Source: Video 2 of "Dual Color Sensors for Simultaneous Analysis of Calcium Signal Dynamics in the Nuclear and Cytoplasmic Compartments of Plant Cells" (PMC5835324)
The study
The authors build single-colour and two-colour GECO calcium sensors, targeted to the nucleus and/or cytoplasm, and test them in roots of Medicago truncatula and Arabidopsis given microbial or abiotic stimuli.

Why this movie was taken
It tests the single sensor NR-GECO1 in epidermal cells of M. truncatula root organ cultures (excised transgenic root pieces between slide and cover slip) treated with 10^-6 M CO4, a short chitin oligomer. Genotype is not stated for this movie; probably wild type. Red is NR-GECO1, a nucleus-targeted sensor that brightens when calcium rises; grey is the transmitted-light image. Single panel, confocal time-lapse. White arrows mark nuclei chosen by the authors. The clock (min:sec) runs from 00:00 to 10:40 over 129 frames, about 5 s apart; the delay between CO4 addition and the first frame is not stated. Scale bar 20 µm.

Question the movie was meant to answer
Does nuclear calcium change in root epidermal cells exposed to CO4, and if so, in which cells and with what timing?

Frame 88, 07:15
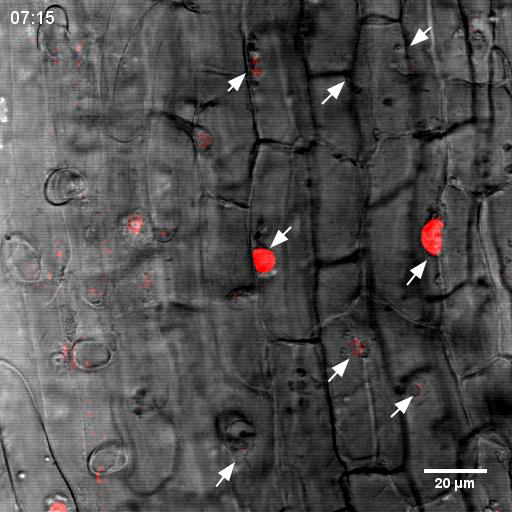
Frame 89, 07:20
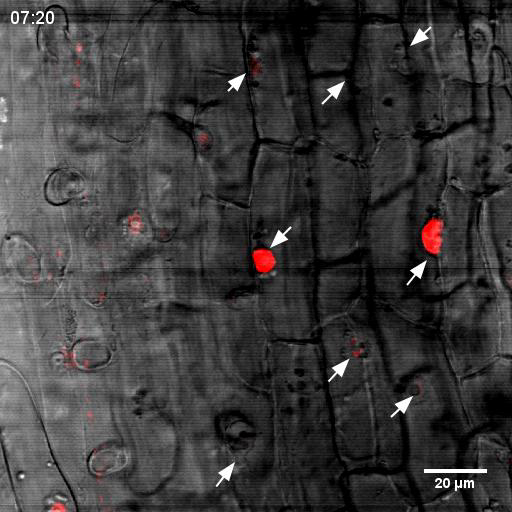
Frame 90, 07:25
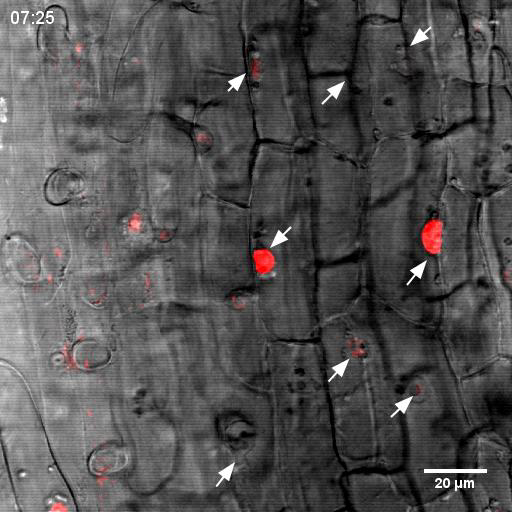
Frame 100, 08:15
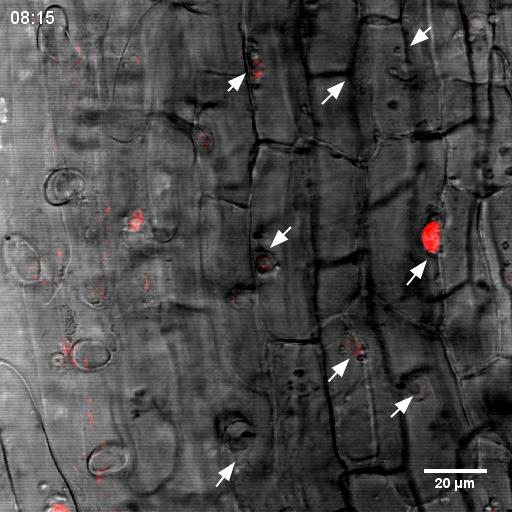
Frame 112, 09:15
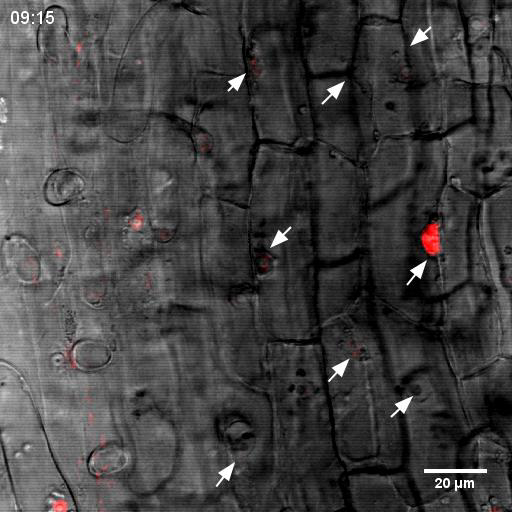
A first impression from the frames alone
One nucleus holds high calcium for about 145 s, then clears it within about 10 s. Seen: NR-GECO1 is intense from 07:00 to 09:20, sags slowly, narrows at 09:25 and falls to weak patches by 09:30. The same nucleus finished its first spike within about 40 s, and the central nucleus, which fired 15 s later, cleared within about 30 s. Inference: the slow sag followed by a fast collapse suggests release or reduced pumping was sustained and then switched off. Permanent pump failure or a dying cell would not recover this way. Merged spikes, temporary stress and a wounded neighbour remain possible.

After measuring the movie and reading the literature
One root nucleus stays calcium-bright seven times longer
In a root treated with a fungal chitin fragment, one nucleus that had already made a normal calcium spike lit up again and stayed bright for about 145 seconds, while the 17 other complete spikes measured in the movie lasted 10 to 30 seconds; the cause was not tested.

The tests that would settle the cause are missing: no raw unclipped data, no cytoplasmic channel, no untreated root culture, no second CO4 recording. What follows is a description of one event.

Root epidermal cells answer CO4 with brief pulses of nuclear calcium. One arrowed nucleus makes a normal pulse at about 3 min, then rises again at 07:00 and stays bright until 09:20. The event lasts 145 s at half height. The other 17 complete spikes, in 12 nuclei including this one, last 10-30 s. So 1 of 18 spikes is a plateau. The rise takes one frame and the final fall about two. The observation is real.

Several measurements limit what it means. About half of the nucleus is clipped in the display, so the core cannot report a sag. In unclipped pixels the signal halves, rebounds once at frames 103-106 and declines again. The bright outline shortens by a quarter in 15 s at onset, but ordinary spikes also shrink as they fade. The sudden ending is shared with ordinary spikes. Dimmer elevations lasting 60-165 s occur at six other places, mostly early in the movie; a long elevation as such is not unique, only an abrupt one at spike brightness.

Unclipped pixels never approach rest, so separate spikes are excluded but partial re-release is not. Drift and focus do not explain the event. Death or permanent pump failure fits badly with recovery. The best guess is one release that ended late (about 45%); a temporary stress or pressure response in an excised, coverslipped cell is next (about 30%), then partly merged spikes (about 20%). Organelle movement did not visibly stop, but that test was crude.

Three other movies show no such plateau. In the Nod-factor movie 0 of 68 events exceed two frames, but elicitor and cells differ, so this is not a control.

The paper does not mention the event. Figure S4D, the trace tied to this movie, matches the bottom nucleus with four short spikes. The nearest opened paper, PMC3810610, reports highly irregular spiking of single nuclei under CO4 in the same system; variable peak width is known with another elicitor, and spike duration changes in dmi1-1. New, at most, is one abrupt, minutes-long, reversible plateau. Two original reports were not readable and figures of the others were not viewed. It is worth counting in unsaturated dual-sensor recordings with water controls; it does not show a regulated switch.

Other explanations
(1) Temporary stress, wounding or pressure response in an excised, coverslipped cell, about 30%. For: mounting; bright outline shortens at onset; other nuclei show slow elevations early in the movie. Against: a normal spike earlier; full recovery; no visible cell collapse. Organelle decorrelation was 0.068 in the plateau versus 0.052 just before, so no streaming arrest was detected, but this crude test had no positive control.
(2) Partly merged spikes, about 20%. For: rebound at 103-106; the bottom nucleus shows two spikes about 35 s apart. Against: one rebound only, never near rest, several fused spikes needed.
(3) Display, focus or drift artefact as the whole cause, under 5%. Clipping hides amplitude but cannot create 29 bright frames; drift is sub-pixel.
(4) A second overlapping nucleus at frames 85-87 (upper lobe fading 164 to 30): possible, explains shape only, not the plateau.
(5) Permanent pump failure or death: disfavoured by the fall within about 10 s and persisting faint resting patches.

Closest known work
Nearest opened: PMC3810610 (passages). CO4 or fungal exudate in Medicago root cultures; spiking 'highly irregular over time for a given nucleus' and variable between nuclei; isolated spikes in <3% of nuclei in water. Same system. Left as new: only the description of one abrupt, minutes-long plateau after a normal spike in one nucleus.
PMC3781040 (passages): oomycete glucan-chitosaccharides give nuclear oscillations of variable peak width in Medicago root epidermis; slower rise, different elicitor.
PMC3880239 (passages): CO4 versus Nod factor; average peak about 45 s, irregular intervals.
PMC6814746 (passages): Arabidopsis nuclear spikes mean 39.5 s, longer rise and fall in dmi1-1.
PMC9060481 (passages): CaM2-CNGC15 feedback and spike fall time in Medicago.
PMC6539980 (passages): indicator affinity shapes decay; plateau-like rises at root hair tips.
PMC6834629, PMC11839481, PMC6786586, PMC11621553: passages opened, no such plateau found in them.
Figures of these papers were not viewed, so a plateau in a plotted trace could have been missed. Genre et al. 2013 and Kosuta et al. 2008 were not found by the searches and not read.

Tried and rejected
Drift and focus as cause: shift about 0.6 px across the event, constant sharpness. Fully separate hidden spikes: rejected from unclipped pixels. Streaming arrest: not detected, crude test without positive control. Repeated frames: the numeric check was cut off in the printout, so not established numerically, though the nucleus changes in every frame listed. Uniqueness of any long elevation: rejected, since seven dimmer tracks of 60-165 s exist; only the abrupt, spike-bright plateau is singular. Shape change as a distinguishing sign: weakened, since ordinary spikes shrink too. The first registration attempt errored and was rerun.

